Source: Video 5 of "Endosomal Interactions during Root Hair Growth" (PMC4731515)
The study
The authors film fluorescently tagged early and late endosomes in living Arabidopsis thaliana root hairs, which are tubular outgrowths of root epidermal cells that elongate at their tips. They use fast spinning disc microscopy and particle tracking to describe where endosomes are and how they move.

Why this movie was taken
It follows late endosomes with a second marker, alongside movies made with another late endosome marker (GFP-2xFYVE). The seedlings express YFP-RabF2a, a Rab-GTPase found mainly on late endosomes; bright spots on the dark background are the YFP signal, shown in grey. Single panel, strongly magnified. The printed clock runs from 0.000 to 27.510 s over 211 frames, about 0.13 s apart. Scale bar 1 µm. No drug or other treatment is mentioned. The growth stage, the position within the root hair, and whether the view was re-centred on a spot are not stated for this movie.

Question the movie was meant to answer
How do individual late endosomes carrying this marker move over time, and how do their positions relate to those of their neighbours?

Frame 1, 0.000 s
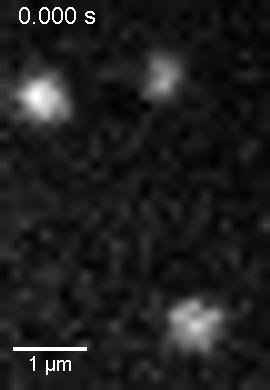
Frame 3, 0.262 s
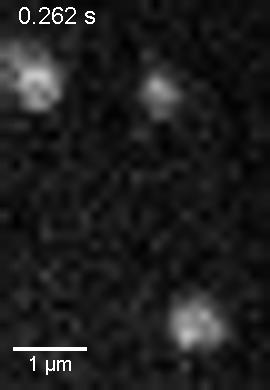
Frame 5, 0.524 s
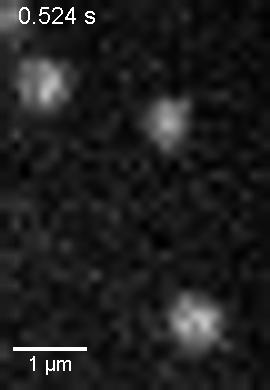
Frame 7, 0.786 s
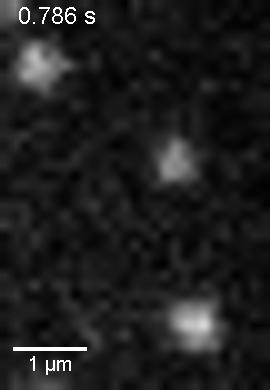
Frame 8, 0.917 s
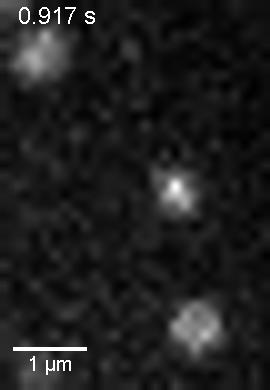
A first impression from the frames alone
One late endosome shuttles: in, out and back in along closely parallel paths, with both inward runs ending near the same neighbour. Frames show an approach (about 0.3-1.3 s), pausing and wandering beside the neighbour, a stepwise retreat to about 3.2 µm (5.8-9.7 s), a pause, then a second approach (about 11.4-13 s). Paths lie roughly 0.1-0.4 µm apart. Actin polarity within one root hair bundle is reported as uniform (PMC3953408) and plant myosin XI studied so far walks one way, so inference favours a change of bundle or strand at each reversal. Local counterflow remains possible. Ending twice near the same neighbour could mean a capture zone there, or simply a filament end or junction.

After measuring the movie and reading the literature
A plant endosome moves in, out, back in
In one movie of a plant root hair, one small sorting compartment ran toward a nearly still neighbour, moved about 3 micrometres away, then ran back and stayed close for about 7 seconds; a minority of compartments in two other movies also reverse, and nothing shows that the neighbour draws it back.

What cannot be tested comes first: neither actin, flow tracers, inhibitors nor mutants appear in these movies, so why this endosome reversed is unknown, and one pair cannot support a return-to-neighbour test.

What is seen is real: in one pair, one late endosome runs in at 1.63 µm/s from 3.2 to 1.5 µm, drifts slowly to about 0.8-1.0 µm, retreats in steps at 0.60 µm/s to 3.2 µm, pauses, and runs in again at 1.66 µm/s to 0.6 µm. The neighbour stays within 0.03-0.05 µm sd, steps barely correlate, and frames are not repeated. The moving spot dims in frames 91-97 but can be followed. Whether the clip was re-centred is undecided; relative distances are unaffected.

Only 1 of 2 inward runs ended in contact, near 0.5 µm for about 7 s; the first stopped 1.4-1.5 µm short. The first path and the retreat are 0.21-0.43 µm apart, but the second comes as close as 0.09 µm to the retreat, so separate tracks are possible, not shown.

Does it need a special cause? Another endosome passes about 1 µm away in the opposite direction during the second run, so two-way traffic exists there. In two GFP-2xFYVE movies, 50 of 408 tracks turn back by at least 1.5 µm, but only 11 of 408 (6 of 353 with strict linking) show three legs as here. S3 turns occur about once per 150 track-seconds against two in 13 s here. The full cycle is therefore uncommon, and choice of an interaction clip may explain its presence. Three S3 objects chosen for reversing turn by about 2 µm.

Turns did not gather near neighbours in S3 (3% v 8% at random times, p = 0.94). S2 had a non-significant excess (24% v 17%, p = 0.19) that vanished with strict linking, which also removes close pairs. This coarse test gives capture no support but does not exclude it in this pair.

The source paper places the movie under 'dancing' endosomes, shows approach, forth-and-back movement and parting in another pair (Fig 5), counts direction changes as discontinuous movement and suggests stepped tethering. It is the nearest known report; the second return and speed asymmetry, in one pair, are what is left. Turning mitochondria and run-wiggle switching are known in root hairs. Figs 1, 2, 6-8 were not opened.

I judge ordinary switching about 65% likely, by inference, and capture about 10%. The event is confirmed, its cause is not, and interest is low.

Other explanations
1. Capture or tethering at the neighbour (about 10%). For: run 2 ends in about 7 s near 0.5 µm, and A drifts in after run 1. Against: only 1 of 2 inward runs reached B. S3 turns lie within 1.5 µm of another endosome in 3% of cases v 8% at random times on the same tracks (29 turns, p = 0.94; strict 4% v 8%, 28 turns, p = 0.91). S2: 24% v 17% (34 turns, p = 0.19), a non-significant excess in the favourable direction; strict 0% v 7% (21 turns, p = 1.0), though strict linking removes close pairs. The test that the claim needs, returns to one neighbour against shuffled tracks in this clip, cannot be run with one pair. The substitute is weak.
2. Strand switching between actin of opposite polarity (possible mechanism within the best explanation, no separate probability). For: run 1 and retreat are 0.21-0.43 µm apart. Against: run 2 and retreat are as close as 0.09 µm; a moving strand would look alike. Untested, no actin imaged.
3. Local counterflow or drag (possible mechanism within the best explanation). For: an endosome passes the opposite way nearby. Against: B stays put, and the runs are 2.7 times faster than the retreat. Untested, no tracer.
4. Drift, re-centring or identity swap as the cause (under 5%). Against: relative distance changes by over 2 µm, low step correlation, frame-by-frame continuity. For: dimming in frames 91-97 and the undecided re-centring test.
The remaining 20% or so is a cause not listed or not separable here.

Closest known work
Nearest: PMC4731515 (source, opened). Same: late endosomes approach, stay close and part, moving forth and back. Left as new: one endosome's second return to the same neighbour and its faster inward than outward motion, in 1 pair.
PMC3953408 (opened, passages): mitochondria in Arabidopsis root hairs turn round along circular F-actin bundles; it cites earlier work for uniform polarity within a bundle and opposite polarity between regions. Same: turning organelles in root hairs. Differs: mitochondria and cell-scale turnaround.
PMC2694364 (opened, passages): root hair mitochondria switch between linear movement, wiggling and arrest, or turn round the filament, as actin remodels. Same: run-pause-wander switching. Differs: organelle, no return to a neighbour.
PMC13680970 (opened, passages; abstract): organelle movement can indirectly affect other organelles in leaf cells; keeps drag as a rival. My reversal search terms found nothing on reversing organelles there.
Not opened, search results only: PMC3792037, PMC8514473, PMC7935954; background leads.

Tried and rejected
- Duplicate frames: none. Shared drift: rejected on A-B distance and low step correlation.
- Fixed-pattern test for re-centring: little power, counts for nothing.
- First tracking pass with velocity prediction: S3 31 of 154 tracks with at least 2 legs of 1.5 µm and 8 of 154 with at least 3; S2 46 of 323 and 11. More permissive linking, so I use a check, which gives fewer.
- S3 track 116 (strict list, 4 legs) lies in a crowded patch near inset lines when viewed; discounted, so even the count of 3 of 151 may be high.
- The three singly followed S3 tracks were chosen for reversing and are examples, not a rate; one varies in brightness (sd 17 on 121) with neighbours at times about 1 µm away.
- S2/S3 scales are approximate (0.28 and 0.26 µm/px); S2 is a z-projection, so swaps are possible.
- My first version called reversals 'common' and 'over several µm'; the counts support a minority of tracks and turns of about 2 µm.

